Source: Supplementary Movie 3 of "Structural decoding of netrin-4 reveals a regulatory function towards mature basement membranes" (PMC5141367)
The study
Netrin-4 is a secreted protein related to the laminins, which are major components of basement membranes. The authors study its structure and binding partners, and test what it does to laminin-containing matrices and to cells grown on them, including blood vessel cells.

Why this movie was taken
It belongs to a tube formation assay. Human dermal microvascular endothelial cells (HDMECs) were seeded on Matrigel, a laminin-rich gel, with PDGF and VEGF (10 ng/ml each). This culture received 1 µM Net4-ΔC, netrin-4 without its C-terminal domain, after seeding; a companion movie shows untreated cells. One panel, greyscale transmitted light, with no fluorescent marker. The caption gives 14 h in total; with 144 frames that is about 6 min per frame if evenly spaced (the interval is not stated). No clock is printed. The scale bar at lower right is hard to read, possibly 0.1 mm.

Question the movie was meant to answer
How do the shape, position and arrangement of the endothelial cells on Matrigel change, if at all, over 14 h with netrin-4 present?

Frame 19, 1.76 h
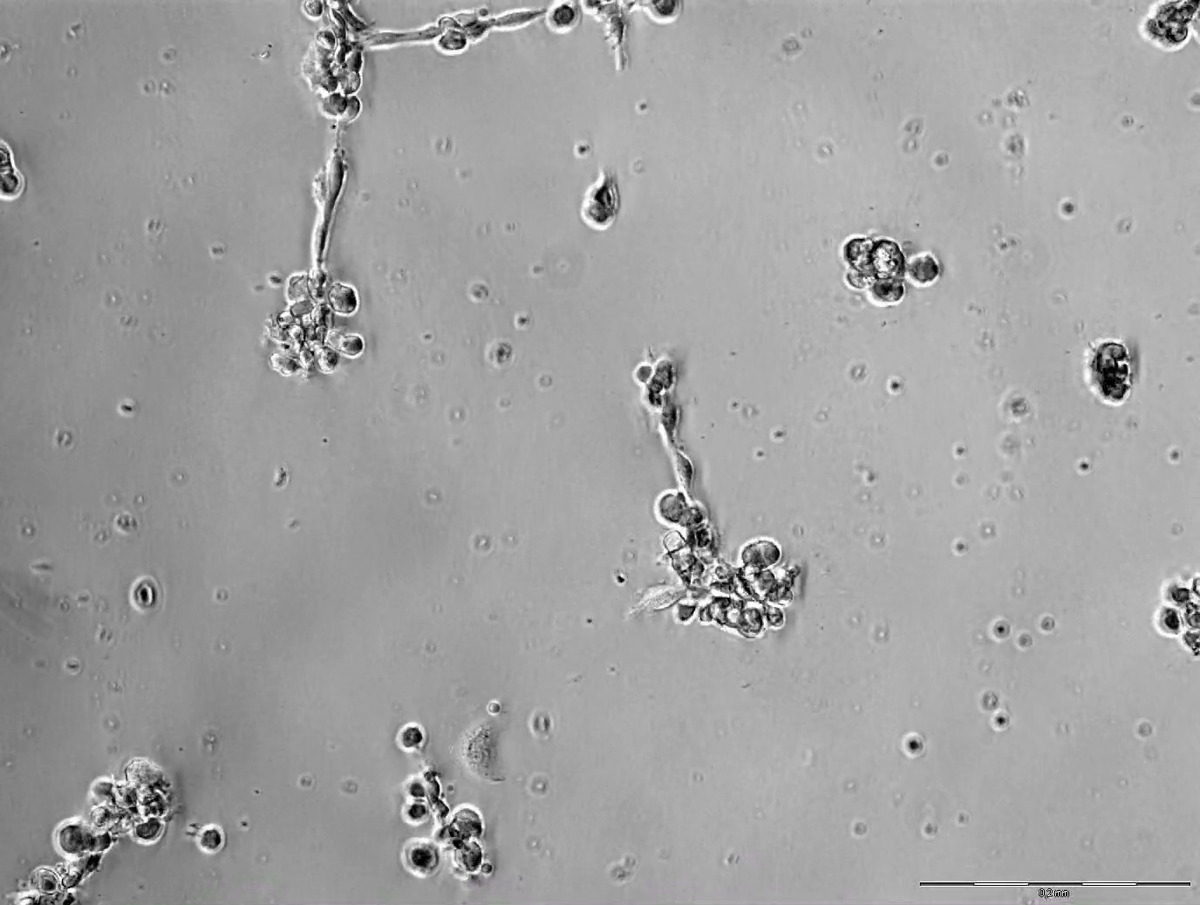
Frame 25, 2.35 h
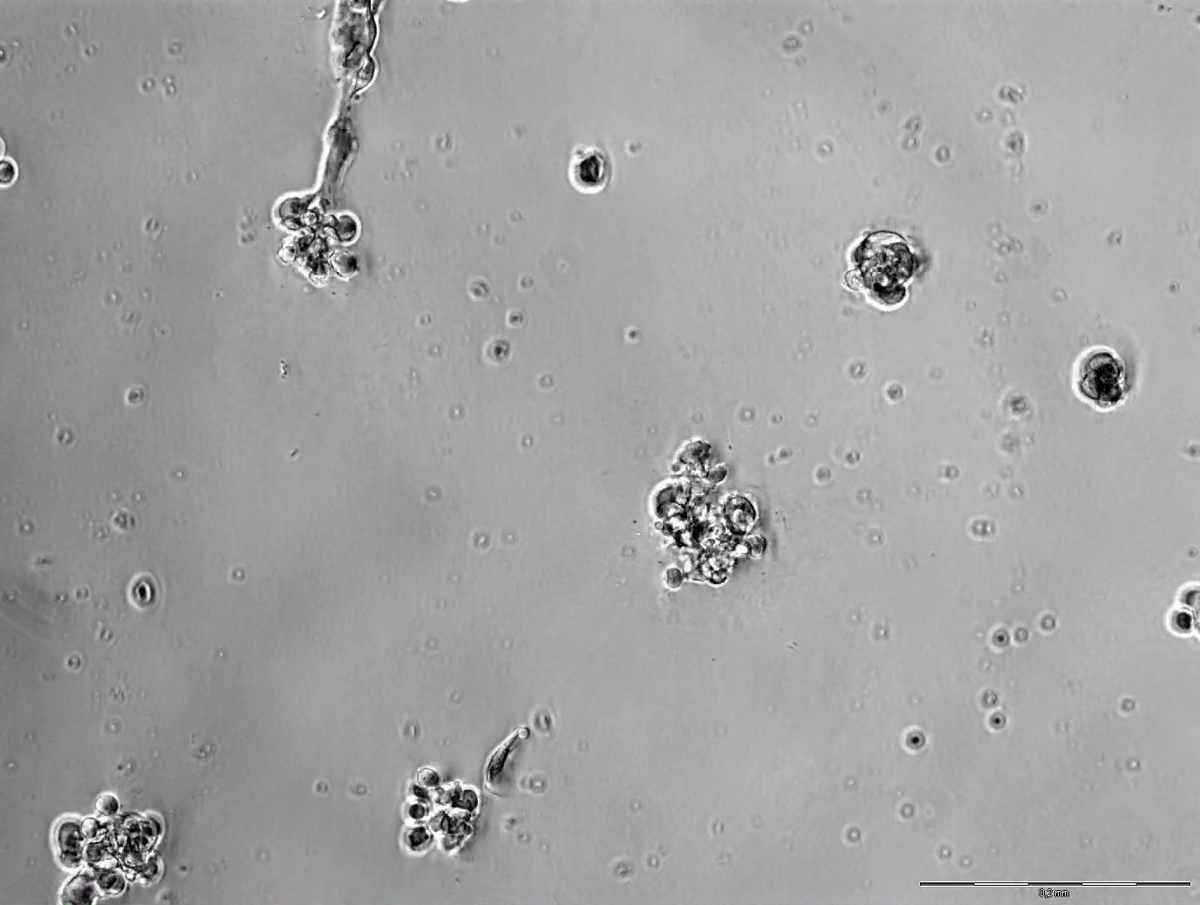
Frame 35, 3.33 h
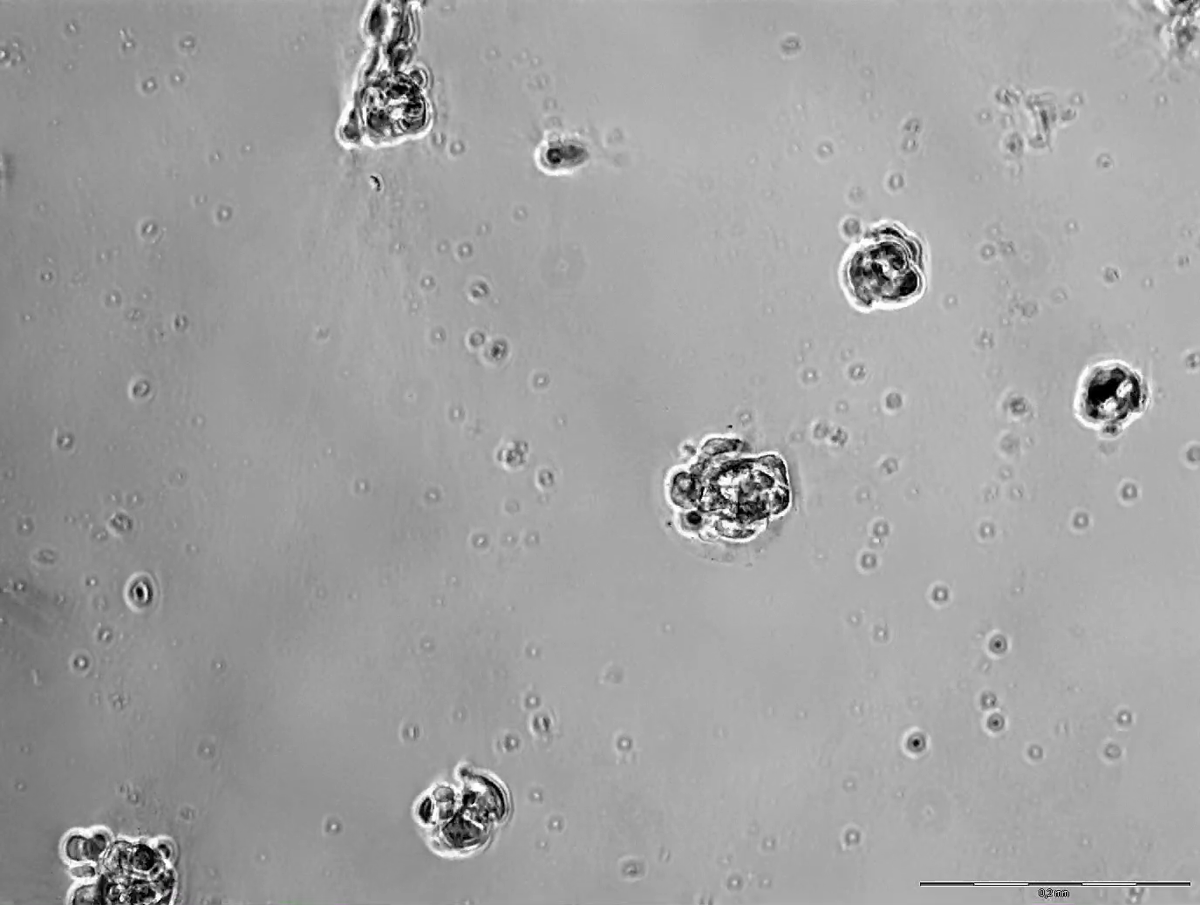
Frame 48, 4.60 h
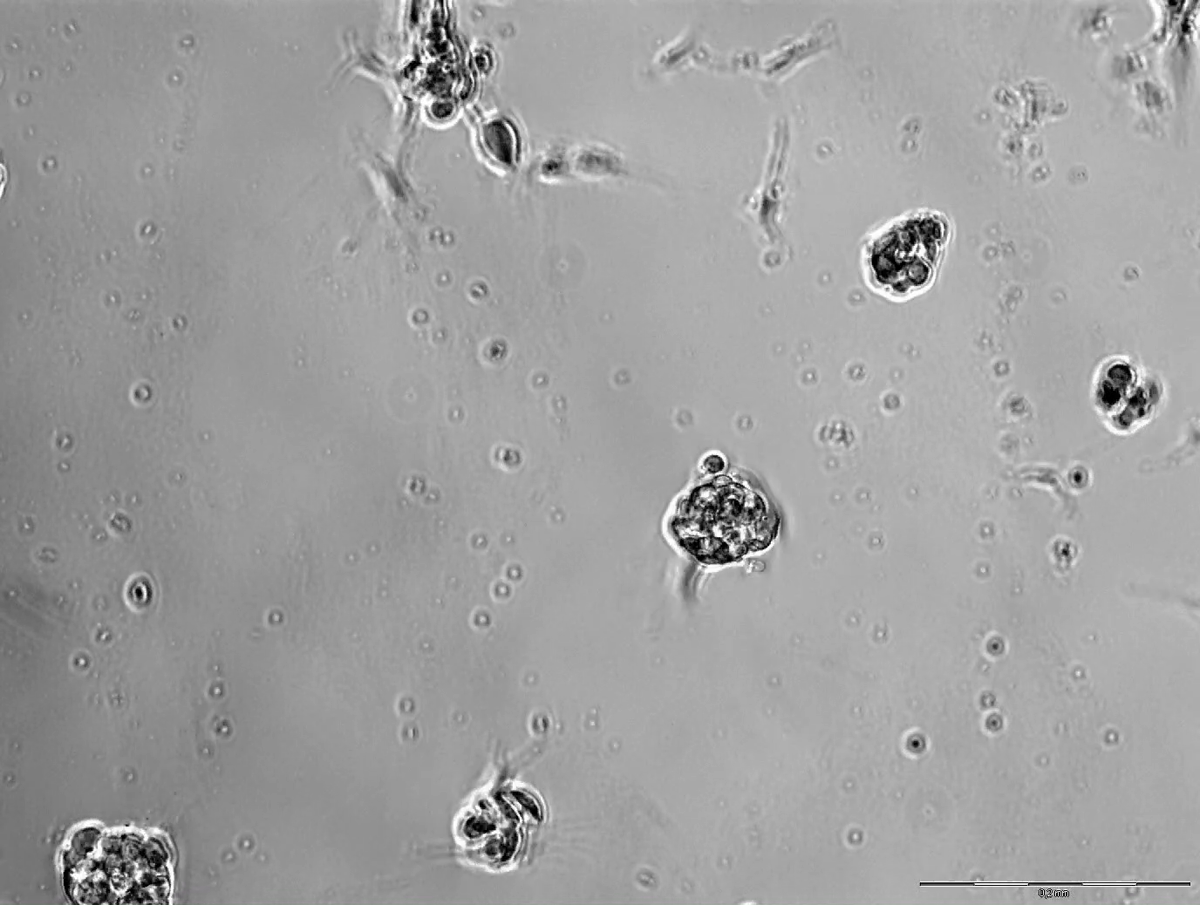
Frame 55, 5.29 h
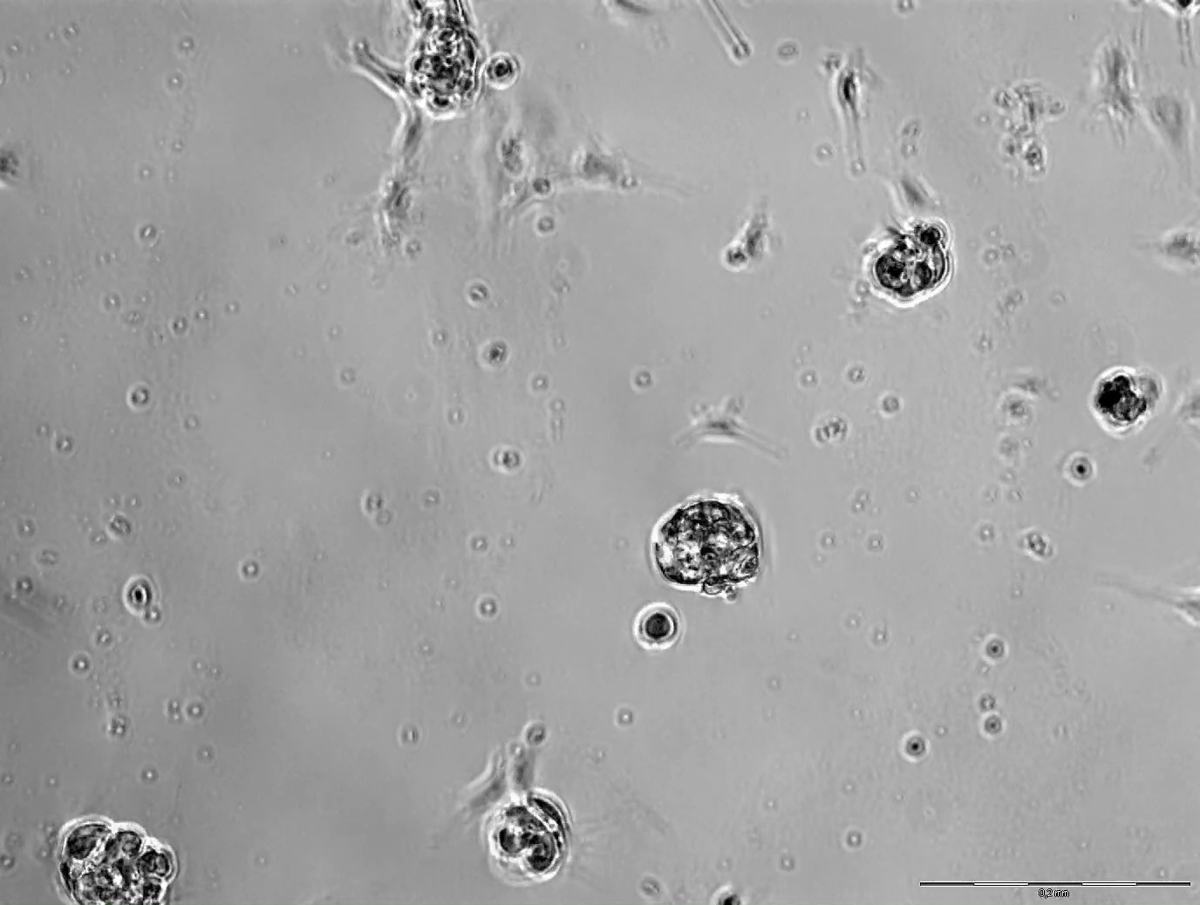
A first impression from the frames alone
Loss and recovery of spreading looks roughly synchronous across the field, including in an isolated pair outside any aggregate. Seen: the isolated pair rounds up while the network collapses (about 1.8–3.1 h) and elongates again at about 3.3–3.5 h. Separate aggregates then begin shedding cells or extending processes, mostly between about 3.5 and 5 h (lower-left by about 5.6 h). Inference: because a pair without an aggregate shares the timing, escape may reflect a field-wide, cell-autonomous return of adhesion, set by a matrix or medium clock, rather than junction loosening inside clumps. The notes treat escape mainly as an edge-cell event.

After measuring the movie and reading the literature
Cells re-spread in turn, not all together
In one netrin-4-treated culture, one isolated pair of vessel cells rounded up and was the first of seven groups to spread again, but only 3 of 7 groups began within three frames of each other, so recovery was staggered and not one shared switch.

On Matrigel with netrin-4, these endothelial cells form short chains, collapse into round balls, and later flat cells leave the balls. The first reader saw an isolated pair on the same timetable and proposed one field-wide clock for the return of adhesion. The tests that would decide this, namely many isolated cells, more fields, and altered dose or medium, cannot be run on one treated movie.

The pair's behaviour is real, but there is only one pair. It is round at frames 26-34 and extends a long process from frame 35, with no frame jump or brightness step at that moment. So a large clump is not needed for early respreading, in this one case.

Synchrony is weaker than described. On the way down, the pair was round while neighbours extended chains, and extended a process while the chains collapsed. On the way up, only 3 of 7 groups start within three frames of the pair's onset, counting the pair, and 4 of 7 within five. First processes appear at frames 35, 37, 38, 40, 45, 48 and 57, read by eye; an automated measure failed for two groups. Onset does not follow clump size significantly. A top-to-bottom trend at n=7 is lost when a left-edge cell is added (p 0.098).

The cause is untested. Small particles drift towards the contracting centre and then stop, which suggests that cells drag the weakened surface inwards before finding grip. Against this, three clumps show no such drift yet respread, and the top clump still draws particles in after its cells spread. The pair may also have a private reason: its cells merge into one outline and separate again, and a neighbour rounds in order to divide. The untreated movie has no such cycle.

The paper's text says that cells remained clustered. Its Supplementary Fig. 8c nevertheless prints this field, with the pair round at 5 h and elongated at 7 h. Those panels match frames ~31 and ~43, and the 14 h panel matches ~82 and not the last frame. The movie therefore probably runs about 10 minutes per frame, about 24 h, and the onsets lie at about 5.7-9.3 h.

A published account already says that blocking laminin or integrins gives a monolayer in place of tubes, and that soft gel limits spreading. What remains new is a staggered order of onset in one field: modest, and a lead only.

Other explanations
1. Field-wide matrix or medium clock (first reader), about 20%. For: pair, upper right and top start within 3 frames, far right within 5. Against: lower middle, centre and lower left are 10, 13 and 22 frames late. A global cue with local thresholds, or a gradient, is not excluded. Test needed (dose, time of addition, medium exchange) cannot be run here.
2. Junction loosening with edge-cell escape, about 17%. For: most escapers leave clump edges; the pair's two cells were themselves in contact and separate into two bodies by frames 44-47, so the pair does not fully exclude this. Against: no clump is needed for an early start.
3. The pair's rounding is private to it (stacking or division), about 15%. For: one compact outline at frames 24-28 and two lobes at 31-34; a nearby spread cell rounds (47-50), splits (51) and flattens. Against: two bodies visible before rounding.
4. Artefact of focus or frame handling, about 3%.

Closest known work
Nearest opened: PMC5141367 (source). Same field; prints the round pair and the elongated pair and flat cells, but describes only clustering. Left as new: a written onset order of 7 groups in 1 field.
PMC9600603 (opened at search terms): states that blocking laminin and integrins inhibits tubes and gives an endothelial monolayer, and that cells spread less on soft or ligand-poor surfaces. Same: loss of laminin engagement favours spread cells over tubes. Differs: no netrin-4, no rounding-then-spreading course.
PMC3909532 (abstract only): netrin-4 inhibits endothelial functions, promotes mural cell adhesion; no timing.
PMC6016924 (abstract only): thicker Matrigel gives trophoblast spheroids; no later respreading.
Eight searches (37 shown; no more were needed) found no study of respreading times; this is limited to titles and abstracts in PMC. Correction: that list is seven searches.

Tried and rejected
Automated ring-texture onset: worked for pair, top and lower left, not for centre and lower middle; one empty-patch control (900,650) also rose from debris. Vertical gradient: p 0.024 at n=7 but p 0.098 once the left-edge cell is included, and chosen after seeing the data; dropped. Size as predictor: not significant. Horizontal position: not significant. Flat object at lower middle as a second isolated cell: ambiguous. Stabilised frames still jitter and drift, so flow was measured relative to the median shift. A check returned no output and was rerun as a check. Panel-to-frame matching was by eye only.

